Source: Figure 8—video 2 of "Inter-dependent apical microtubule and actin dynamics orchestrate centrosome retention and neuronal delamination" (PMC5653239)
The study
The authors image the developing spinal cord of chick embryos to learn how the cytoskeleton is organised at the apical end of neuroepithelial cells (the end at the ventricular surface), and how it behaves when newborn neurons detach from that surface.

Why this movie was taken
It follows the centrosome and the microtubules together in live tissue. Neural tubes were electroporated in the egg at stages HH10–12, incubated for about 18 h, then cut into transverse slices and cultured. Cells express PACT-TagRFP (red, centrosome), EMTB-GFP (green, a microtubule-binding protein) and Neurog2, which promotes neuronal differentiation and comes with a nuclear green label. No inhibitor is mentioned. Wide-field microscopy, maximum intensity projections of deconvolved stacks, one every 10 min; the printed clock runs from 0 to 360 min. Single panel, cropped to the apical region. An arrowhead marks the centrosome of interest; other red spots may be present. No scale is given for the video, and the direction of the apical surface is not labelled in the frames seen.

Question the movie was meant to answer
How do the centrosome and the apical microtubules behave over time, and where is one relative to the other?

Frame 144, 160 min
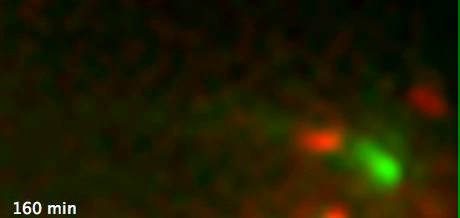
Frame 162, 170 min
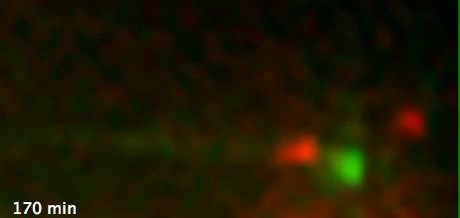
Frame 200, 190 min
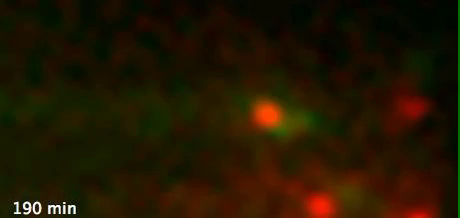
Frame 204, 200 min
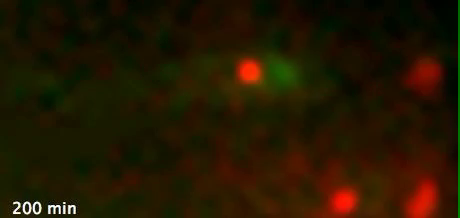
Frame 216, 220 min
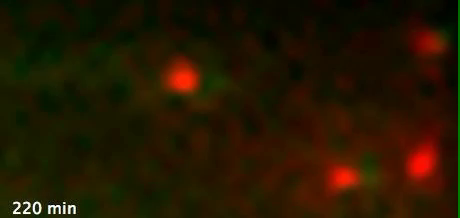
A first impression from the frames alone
A microtubule patch trails the centrosome on its apical side during withdrawal. Frames: after the order reverses, the EMTB patch stays apical to the centrosome from 150 to 230 min, apart from partial overlap at 190 min. At 200, 220 and 230 min the gap is similar although the centrosome moves far basally, while neighbouring spots do not follow. Inference: both are probably carried in one retracting tip, or microtubules tether them. Dynein pulling on a free centrosome would be expected to widen the gap. The centrosome would then lead, with an array dragged behind it.

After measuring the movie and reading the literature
Microtubule patch follows the centrosome, then fades
In one newborn neuron pulling away from the inner surface of the spinal cord, a clump of microtubules stays on the surface side of its retreating centrosome for about 50 minutes while fading, as the source paper already draws.

The test this claim most needs, a membrane marker in the same cell, does not exist in these files. What follows is one cell in projection.

A newborn spinal neuron detaches by tightening a ring of actin and microtubules near its apical end. Its centrosome, at first on the ventricular side, must pass that ring to be kept. The question is whether the microtubule patch then comes along.

It does for about 50 minutes. Green lies basal of the red centrosome at 130 min, overlaps it at 140 and is apical from 150. From 150 to 200 min the apical excess beats random positions in 6 of 6 steps (p<=0.004). Relative to an apical red spot, the centrosome moves 2.0 µm basally and the patch 2.4 µm. The sign change rules out a fixed colour offset as the cause.

The rest is weaker. The gap is not constant: it runs from 1.65 to 0.43 µm, with a coefficient of variation of 0.41 and an overall fall. Movements agree in total but not step by step (r=0.01, n=5), so neither a rigid link nor rigid carriage is shown. The patch loses 7-10 fold of its signal. By 210-230 min the apical bias is marginal, and red spots that are not withdrawing show equally strong apical green in 14 of 15 tracked samples. Green under saturated red is also damaged by compression. At 250 min the brighter green is basal.

The likeliest account is that both are in one retracting tip where the ring is being lost. Fig 4 video 3, which has a membrane marker, shows an EMTB cap on a detached, shortening tip. In Fig 8 video 5 the membrane tip stays 11-17 px beyond the centrosome in 13 of 13 withdrawal steps, though part of that is blur, since it measures 7-11 px before constriction. These are different cells with different labels. A slack microtubule tether remains possible. The argument against dynein fails, because the gap need not widen if the whole tip retracts.

The source paper already reports this. Its text says the centrosome moves before the microtubules resolve, in 8 cells, and that the EMTB band is lost from the withdrawing tip, in 22 cells. Fig 6B'' and D'' plot that loss. Fig 8B prints frames of this cell with green apical to red. Fig 10 says the condensation 'persists distal to the now retained centrosome' and then disappears. Only a one-cell distance trace is added.

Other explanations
1. Microtubule tether, centrosome dragging the patch (0.1). For: net joint movement. Against: varying gap, uncorrelated steps, no filament resolved across the gap. A shortening or slack link is not excluded.
2. Patch in another cell or the shed particle (0.1). For: no membrane label. Against for 150-200 min: it moves 2.4 µm basally, while shed particles part from the tip in Fig 4 video 3 and Fig 8 video 5. The speck 1.5-1.7 µm away at 260-270 min could be this.
3. Artefact or background bias: about 0.05 for 150-200 min; about 0.5 for 210-230, where neighbours show equal apical green and green under saturated red is corrupted.
4. Dynein pulling on the centrosome: untested. It need not widen the gap if the tip also retracts, so the first reader's argument against it fails.

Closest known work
PMC5653239 (source, opened) is the nearest: same order, persistence distal to the centrosome, and loss at the tip. What is left is a one-cell distance trace. PMC7252506 (opened, passages): process retraction in chick neurons with centrosome and remodelled cilium located relative to the tip; no EMTB patch in those passages. PMC7892903 (review, opened, passages): summarises the source; no trailing patch in those passages. PMC4066580 (Das and Storey 2014): not in the open collection, not read.

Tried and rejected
First tracking script printed nothing; redone. Constant gap: rejected (CV 0.41). Lock-step movement: not found (r=0.01, n=5, low power). Patch after 200 min as a distinct object: not separable from neighbours. Extension to 240-270 min: rejected. The upper right red spot could not serve as an apical control because its apical side is cut off.

